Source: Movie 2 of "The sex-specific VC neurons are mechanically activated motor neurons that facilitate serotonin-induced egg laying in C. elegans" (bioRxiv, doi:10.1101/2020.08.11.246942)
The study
The authors examine what the six VC motor neurons, which synapse onto the vm2 vulval muscles, do in egg laying. They block, silence or optogenetically stimulate cells of the circuit and record calcium in freely behaving adult hermaphrodites.

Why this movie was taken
It belongs to the experiment with Channelrhodopsin-2 in the VC neurons and GCaMP5 plus mCherry in the vulval muscles, in a lite-1 mutant background. Channelrhodopsin needs all-trans retinal (ATR); the movie does not state the ATR condition, but it is presumably +ATR. The single panel shows the GCaMP5:mCherry ratio in the vulval muscles in false colour, blue for low calcium to red for high. The VC neurons are not the cells displayed. Labels mark the anterior and posterior muscles and 'blue light on'. The same blue light excites Channelrhodopsin and GCaMP5. Wide-field, 20x objective, captured at 20 Hz; recordings used up to 5 min of continuous light. Playback speed is not stated and the frames shown have no clock or scale bar.

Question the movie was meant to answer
What, if anything, happens to calcium and movement in the vulval muscles while the VC neurons are stimulated with light?

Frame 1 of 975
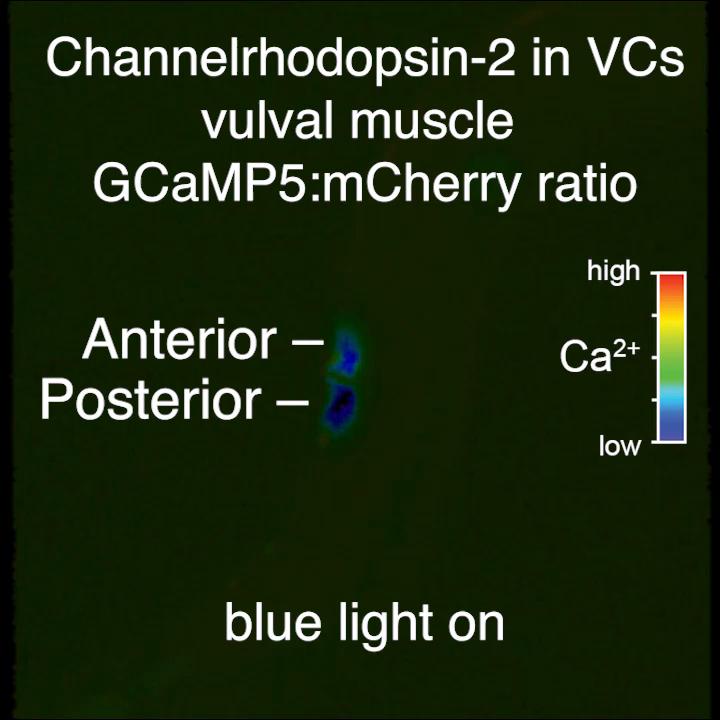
The vulval muscles are at rest, with low calcium in both the anterior and posterior groups, which lie on either side of the vulval opening. Their GCaMP5:mCherry ratio sits at the low end of the scale, slightly lower in the posterior group. The only warmer point is a dim rim at the ventral edge of the anterior group, where faint signal makes the ratio less certain. Dividing by mCherry largely corrects for movement and focus, so the ratio mainly reports calcium.

From other work, vm1 and vm2 muscles in each group pull the vulva open to release eggs. The serotonergic HSN neurons promote the active egg-laying state. HSN and the cholinergic VC4 and VC5 synapse only onto vm2, and vm1 is joined to vm2 by gap junctions (PMC3601818). Muscle calcium can rise as a weak twitch, strongest at the ventral tips of vm1 (PMC5142809), or as a strong transient shared by both groups, which opens the vulva.

Channelrhodopsin-2 should let light depolarise the VCs directly, asking whether VC activity alone can excite the muscles and whether any response goes as far as egg release. The lite-1 background reduces the worm's own reaction to blue light. The light is already labelled on, so this low calcium is an early state under light, not a dark baseline; whether the VCs are firing cannot be seen here.

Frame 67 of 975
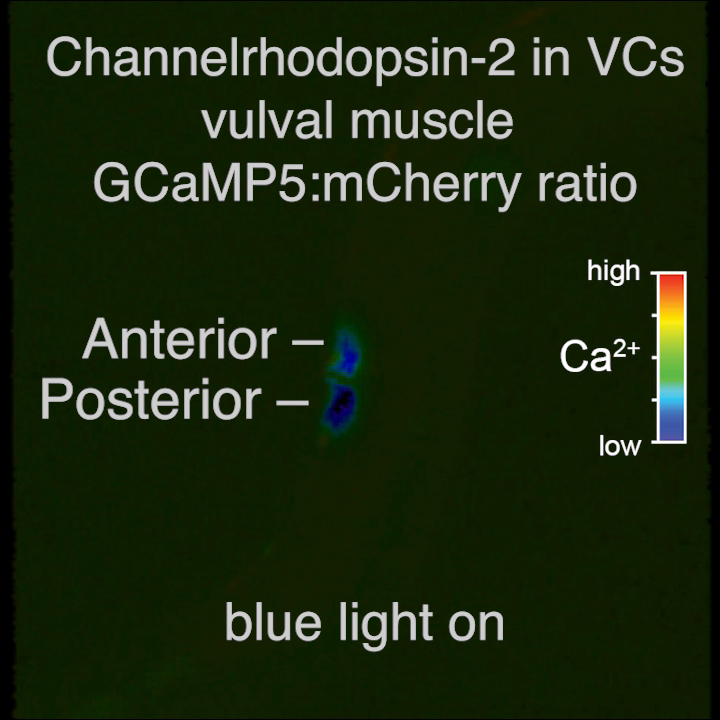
The vulval muscles give no new information here, because the opening picture is held still behind the titles. Calcium is still at the low end of the scale in both the anterior and posterior groups, but it is the same instant repeated, so this is not a quiet stretch of muscle activity and sets no minimum latency for the VCs.

What can be read is the state of the muscles at that instant: both groups relaxed, a small gap between them, and the posterior group slightly lower than the anterior. That difference could be a fixed offset in reporter level or focus, or a slightly higher resting calcium in front, and one instant cannot separate these.

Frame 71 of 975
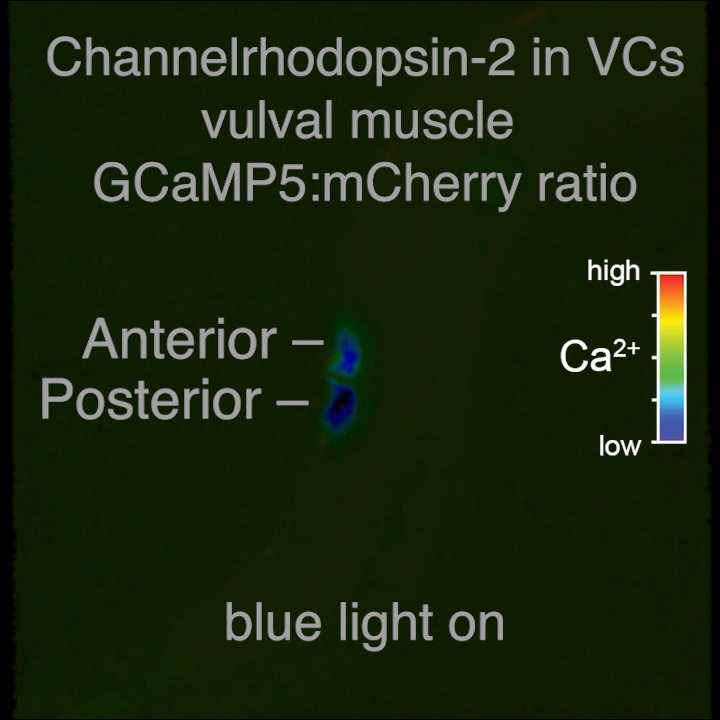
The vulval muscles did not visibly change, and they could not have: the worm is still the same held picture, with low calcium in both groups and the posterior group slightly lower. Only the titles, including 'blue light on', are fading.

The fading label does not mean that stimulation is ending. GCaMP5 is excited by the same blue light that drives Channelrhodopsin, so any picture with a GCaMP5 signal was taken with the VCs illuminated. Whether that light has yet made the VCs fire or moved the muscles toward threshold cannot be judged until the worm itself moves on.

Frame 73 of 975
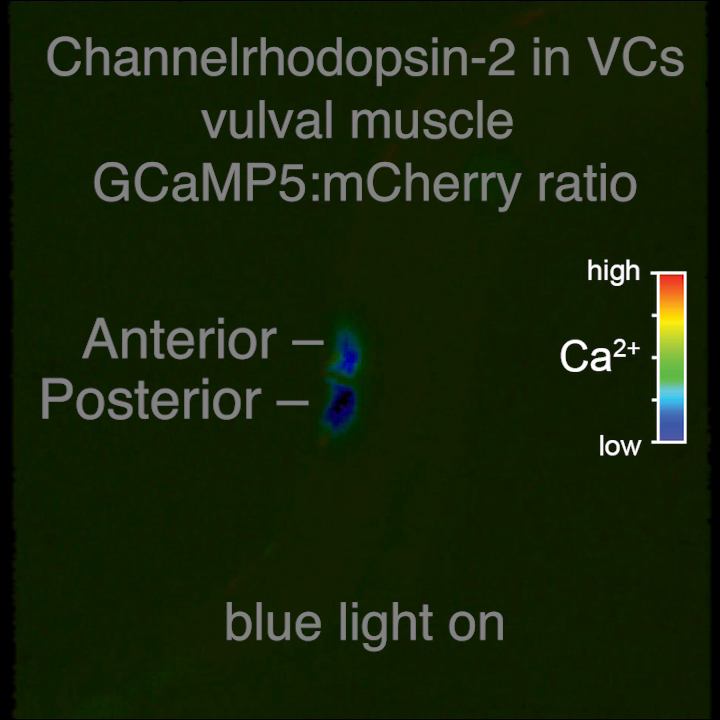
The vulval muscles are shown in the same held picture, at low calcium on both sides of the vulval opening, so no time has passed for the worm and the absence of a response carries no weight. Only the text fades.

From other work, Channelrhodopsin-2 opens within milliseconds, while muscle calcium and its GCaMP5 report usually need a tenth of a second or more. A real latency would therefore have to be measured from the moment the light came on, which this opening does not show.

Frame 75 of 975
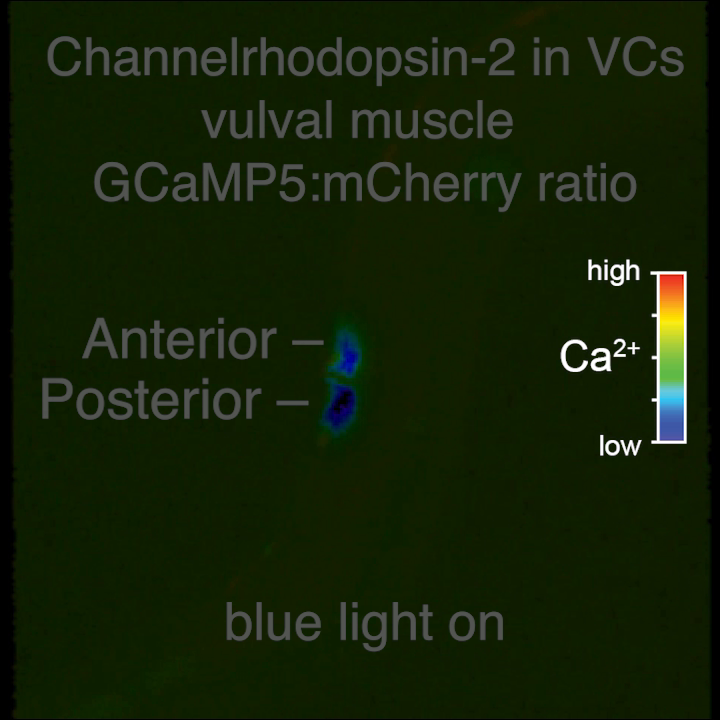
The vulval muscles remain frozen in the opening picture, low in calcium on both sides, while the titles fade further. This is neither a failed response nor evidence of rest under stimulation.

From other work, vulval muscles outside the active egg-laying state are poorly excitable and show mostly small twitches. The single resting picture fits that inactive state, but a worm between twitches in an active state would look the same.

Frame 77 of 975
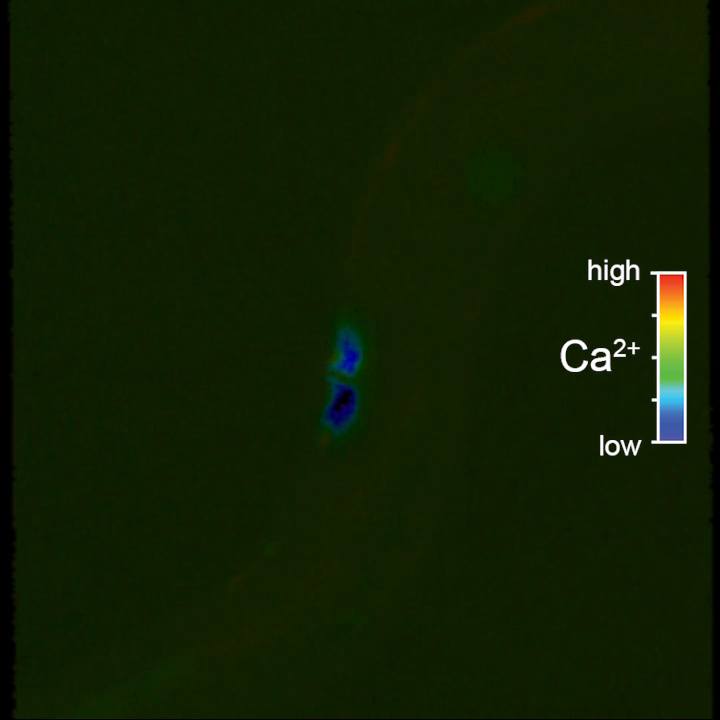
The vulval muscles are at rest in the last picture of the held opening: calcium is low in both the anterior and posterior groups, the posterior is slightly lower, and the gap between them is unchanged. The whole scene has barely begun to shift, so this is effectively the starting state of the recording.

With the titles gone, the worm's faint body shows as a gentle S-shaped bend, with the muscles along its ventral edge, close to where the curvature changes. From other work, vulval muscle twitches are phased with locomotion and tend to come as the nearby ventral body wall contracts (PMC5142809), so posture may affect when the muscles respond. One instant cannot test such a link.

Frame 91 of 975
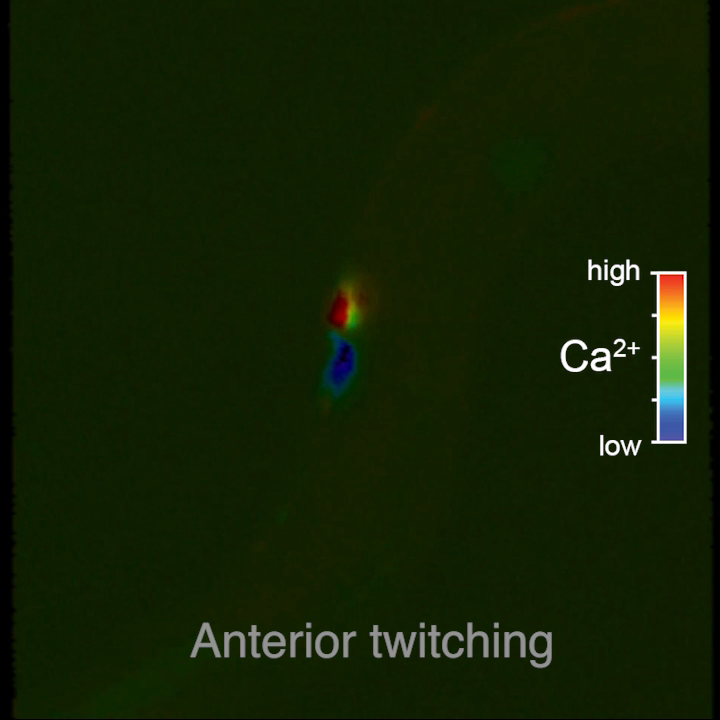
The anterior vulval muscles are now excited while the posterior group stays at rest, a one-sided twitch as the label says. Calcium is already rising in the first pictures after the held opening, first at the ventral edge of the anterior group close to the vulval opening and then dorsally. The ventral part reaches the top of the scale about 0.2 s after the worm starts to play. Light onset is not shown, so this is not a measured latency.

The muscles barely change shape: the anterior group does not shorten measurably and the two groups move at most slightly apart, as expected if a weak pull opened the vulva a little. No egg emerges. From other work, twitches are strongest at the ventral tips of vm1, which the VCs do not innervate (PMC5142809). VC input to vm2 could reach vm1 through gap junctions, or the twitch could have another source.

The worm is also sliding headward, carrying the vulva about one muscle-group length, and is slowing. A body movement could therefore have helped trigger the twitch, and one event cannot show that light through the VCs caused it.

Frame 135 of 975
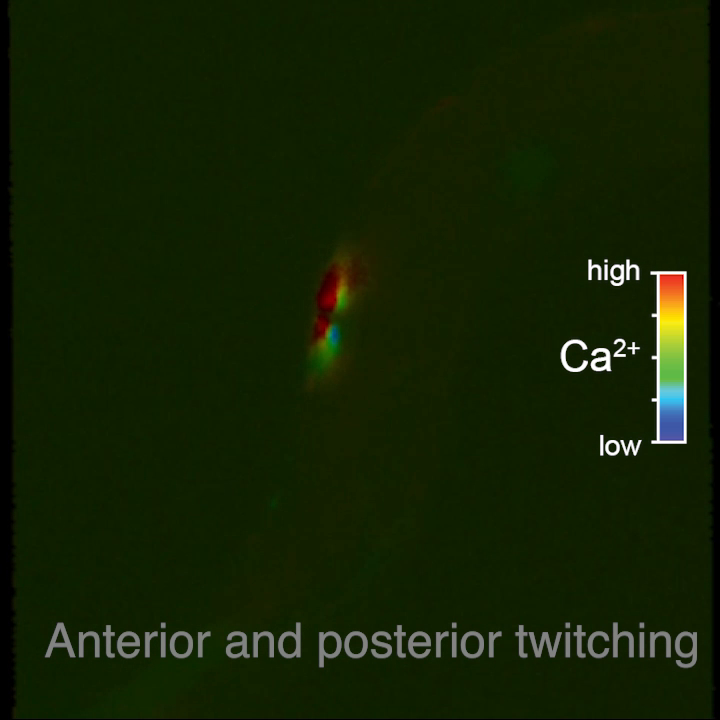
The posterior vulval muscles have now joined the anterior group, so calcium is raised on both sides of the vulva. The anterior group first spreads its activity dorsally, until its dorsal lobe also reaches the top of the scale, then partly relaxes around frames 113 to 129 just as the posterior group comes on. The posterior group is low until about frame 119, then climbs to the top of the scale at its ventral edge within about 0.3 s, with its dorsal part lagging. The hot ventral edges nearly meet across the opening, but the centres of the two groups come no closer, and no egg emerges.

The posterior recruitment comes about 1.4 s after the anterior rise (assuming 20 Hz capture, which here means about 30 movie frames per second of worm time). That is slow for direct electrical spread, so the posterior muscles probably needed accumulating VC input, weak coupling or a mechanical change to reach threshold. Before its calcium rose, the posterior group narrowed to about two thirds of its width, perhaps stretched or rolled as the body slid.

The worm's headward slide stops in this interval. From other work, Channelrhodopsin in the VCs halts locomotion (PMC5142809), so the stop is an indirect hint that the VCs are being driven, though worms also pause on their own.

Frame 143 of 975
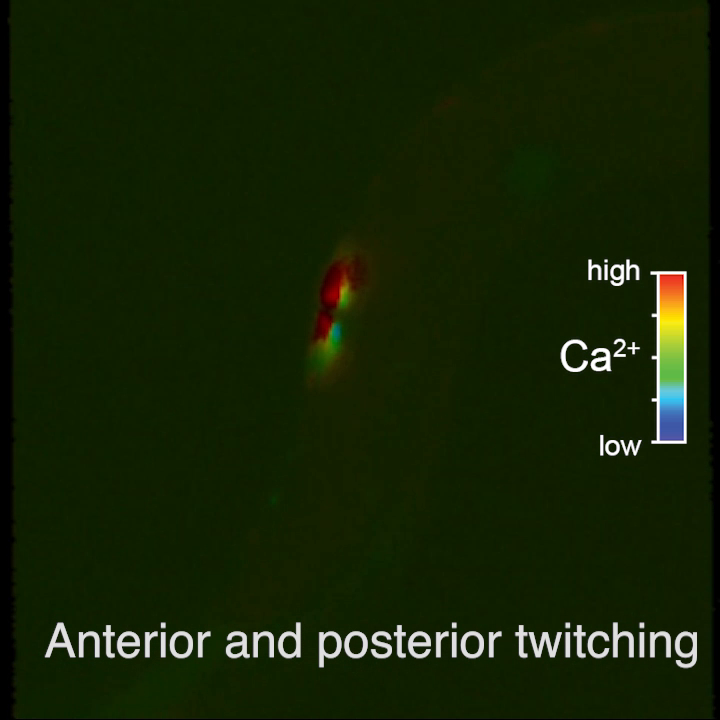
Both vulval muscle groups stay excited, and calcium is still spreading within each without becoming a uniform transient. The anterior group recovers from its partial dip, with its dorsal lobe heating again toward the top of the scale. In the posterior group the ventral zone beside the vulval opening stays at the top of the scale and broadens slightly, while the small dorsal patch next to it eases up from near the bottom but remains low. The far end of the posterior group sits at intermediate levels. The groups keep their spacing, with no shortening, opening or egg.

This lasts only about 0.3 s, so the posterior gradient could still be the leading part of a spreading event. The two sides already differ: the anterior group is excited through much of its depth, while the posterior is excited mainly at its ventral edge, where vm1 may contribute most. Both sides being active is therefore not enough for egg release here. From other work, that needs strong, coordinated contraction including vm2.

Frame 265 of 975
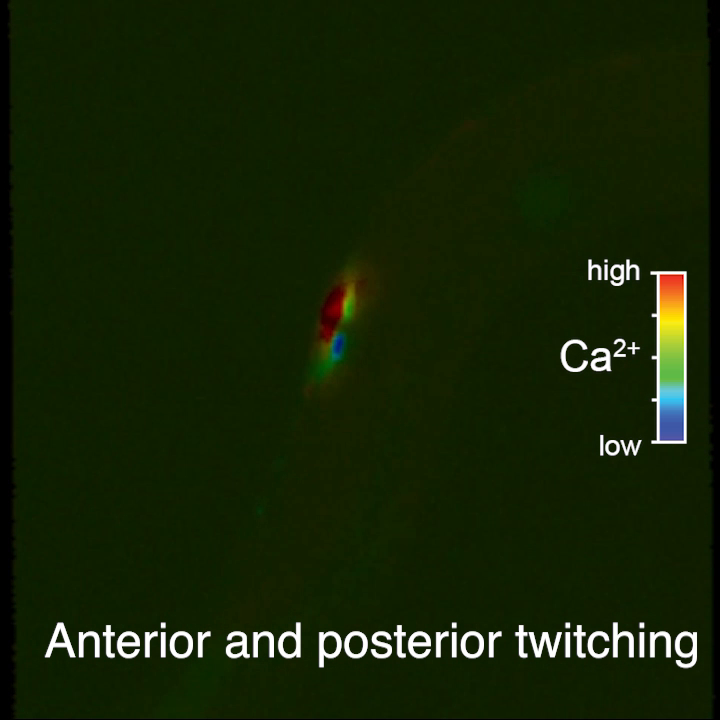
The posterior vulval muscles twitch again and then drop out of the shared activity while the anterior group stays excited, so the response becomes lopsided without any egg release. Posterior calcium dips around frame 179, recovers to a peak near frame 211, then runs down over about 1.5 s until by frame 261 almost nothing is left at the top of the scale and the dorsal patch is near the bottom. A brief ventral rebound is beginning in the last frames.

Over about 4 s the anterior ventral zone stays at the top of the scale, which hides separate twitches there. Its dorsal lobe is not so saturated: it is very hot around frames 165 to 187, cools by frame 199 and heats again near frame 241, so the anterior drive is also rising and falling. Even at their widest, the hottest zones cover about half of the anterior group and a quarter of the posterior, far from a uniform transient.

The vulva creeps headward until about frame 229, then slips back by about half a muscle-group length as the posterior calcium falls, so a posture change may contribute. The light gives no sign of having changed. Steady VC illumination therefore does not hold both groups active; probably VC drive keeps the muscles near threshold, while posture or weak coupling decides which side fires.

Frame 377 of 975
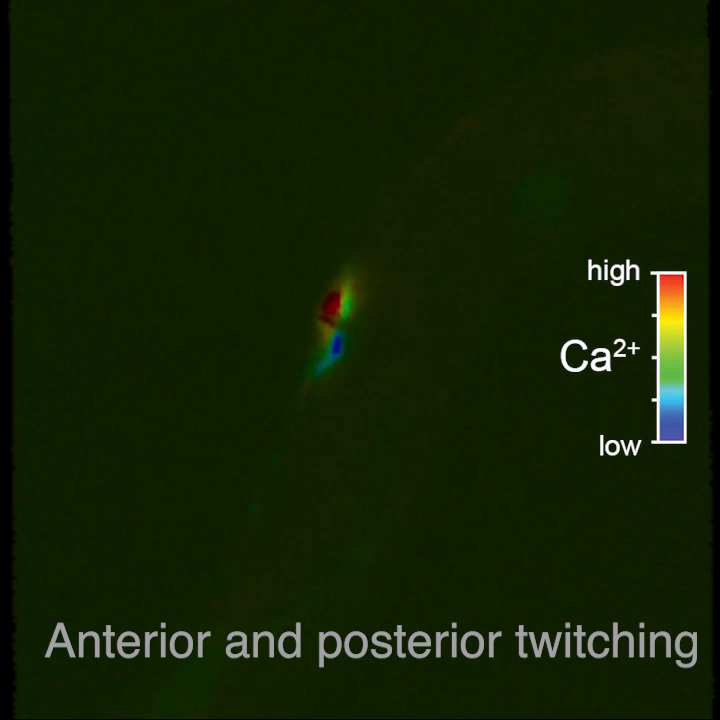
The posterior vulval muscles twitch repeatedly while the anterior group stays active, so the vulva keeps twitching without releasing an egg. Posterior calcium peaks near frames 269, 297 and 325, a little under 1 s apart, then twice more in quick succession near frames 347 and 359. Between the first three peaks the hot ventral edge almost disappears, around frames 287 and 309. The dorsal patch stays low throughout. From the last peak the group falls to low calcium in about 0.6 s.

Rises and falls this brief fit separate bouts of excitation with GCaMP5 decay between them. Each begins at the ventral edge beside the opening, which supports vm1 as the main contributor. The anterior ventral core stays saturated but its hot zone shrinks and its dorsal lobe cools from about frame 325, so drive to both sides may be waning together. The worm is now almost stationary, so these twitches do not ride on a locomotion cycle.

Stimulated VCs probably keep the muscles excitable, but ventrally confined activity still does not become a full transient. Without a dark period, spontaneous twitching remains possible.

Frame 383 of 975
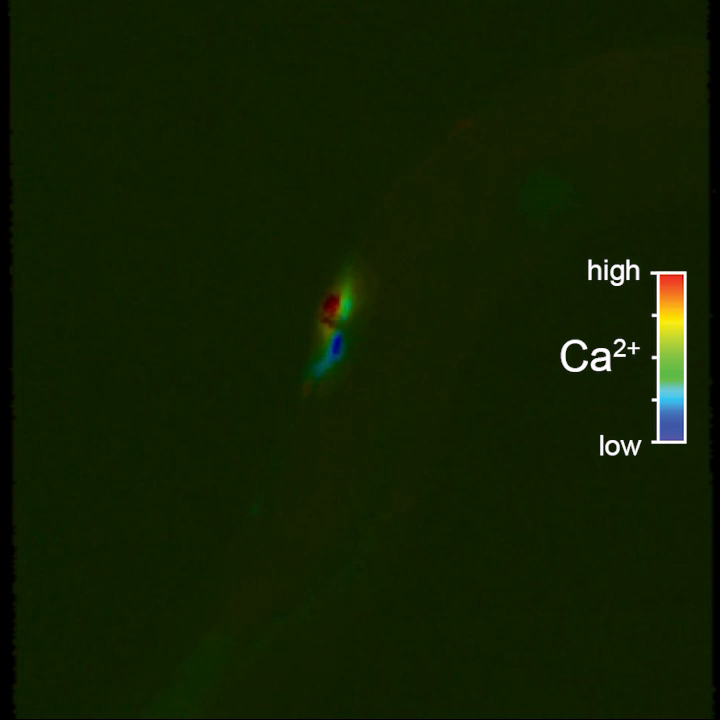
The anterior vulval muscles begin to relax while the posterior group keeps cooling after its last twitch. The hot anterior core beside the opening shrinks by about 40% in 0.2 s and the dorsal lobe cools a little, although the brightest part of the core is still at the top of the scale. Neither group visibly changes length, the vulva does not open, and no egg appears.

The speed fits GCaMP5 reporting a real drop in excitation. Both sides are now falling, which suggests that whatever was driving them has eased together. The sharp boundary between the hot anterior edge and its quieter posterior neighbour still shows that high calcium on one side is not enough to re-excite the other at this moment. The "twitching" label is fading, but that is an annotation and does not show that VC stimulation has changed.

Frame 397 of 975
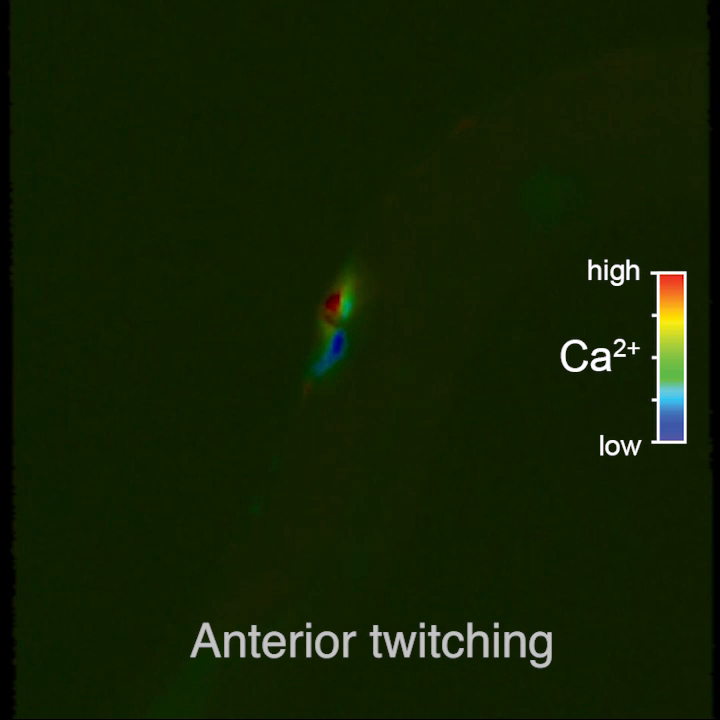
The anterior vulval muscles dip and then start to twitch again on their own while the posterior group finishes relaxing, which is what the new "anterior twitching" label describes. The hot anterior core beside the opening shrinks to its smallest around frame 391 and roughly doubles again by frame 397, with the dorsal lobe cooling and warming in step. The posterior group cools along its whole length. No egg appears.

The dip and recovery take about half a second, so the anterior core is being re-excited rather than simply held active. The posterior muscles fired earlier under the same apparent light, so they are not incapable of responding.

From other work, VC4 and VC5 flank the vulva and synapse onto vm2, so VC drive alone would be expected to reach both groups. The persistent asymmetry suggests that local excitability, posture-linked input or weak coupling decides which side responds.

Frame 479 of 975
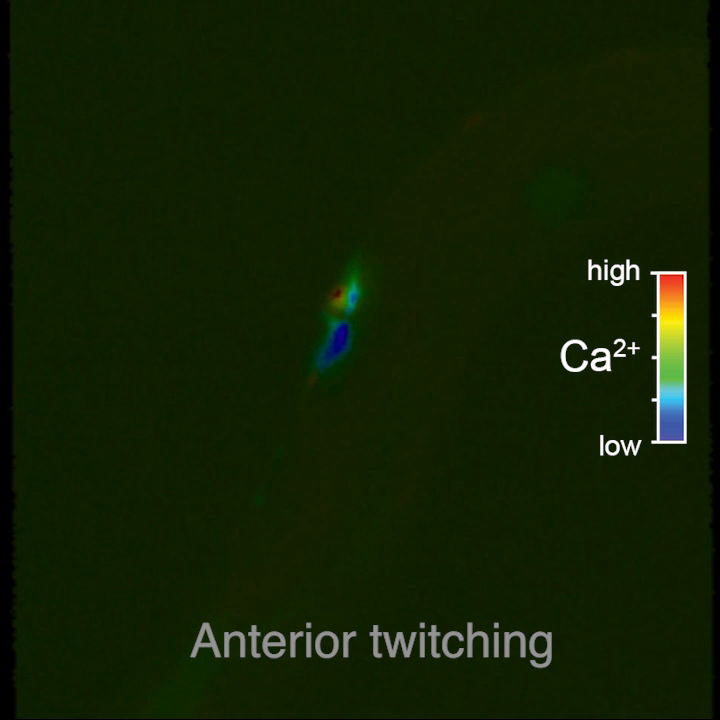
The anterior vulval muscles give one clear twitch and a smaller one, then wind down, while the posterior group settles to rest, so the vulva approaches quiescence without having released an egg. The anterior core and dorsal lobe peak near frame 411, fall by frame 437, rise weakly near frame 453, and by frame 479 only a small ventral spot is left, just below the top of the scale. The posterior group becomes more uniformly low.

The first fall takes about 0.9 s, compatible with GCaMP5 decay after a bout of excitation. The whole decline takes about 2.3 s because the twitches become smaller, not because one signal decays slowly. The ventral site, perhaps vm1, is the last to fall. Nothing indicates that the light changed. VC output may be adapting, for example through partial Channelrhodopsin desensitisation, or the muscles may be losing excitability. The worm is nearly still, so a posture shift is a less obvious cause here.

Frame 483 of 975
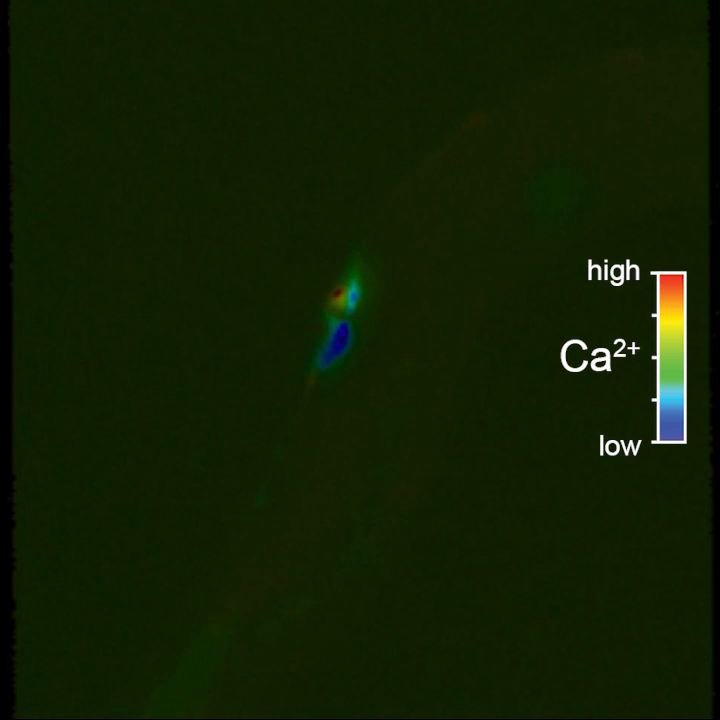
The vulval muscles did not visibly change: the anterior group keeps its small ventral spot of raised calcium beside the opening, with a cooler dorsal lobe, while the posterior group stays low. Neither group shortens and no egg appears. Only the "anterior twitching" label disappears, which is an annotation and does not mean that VC stimulation has stopped.

About 0.1 s of worm time is too little to tell whether the anterior decline has paused or is continuing slowly. The remaining spot could be weak ongoing excitation, perhaps in vm1, or calcium and GCaMP5 still decaying. The posterior muscles lie right next to it and remain quiet, so this local activity is still not recruiting them. If the VCs are still being driven, their output is not at this moment enough to produce a shared transient.

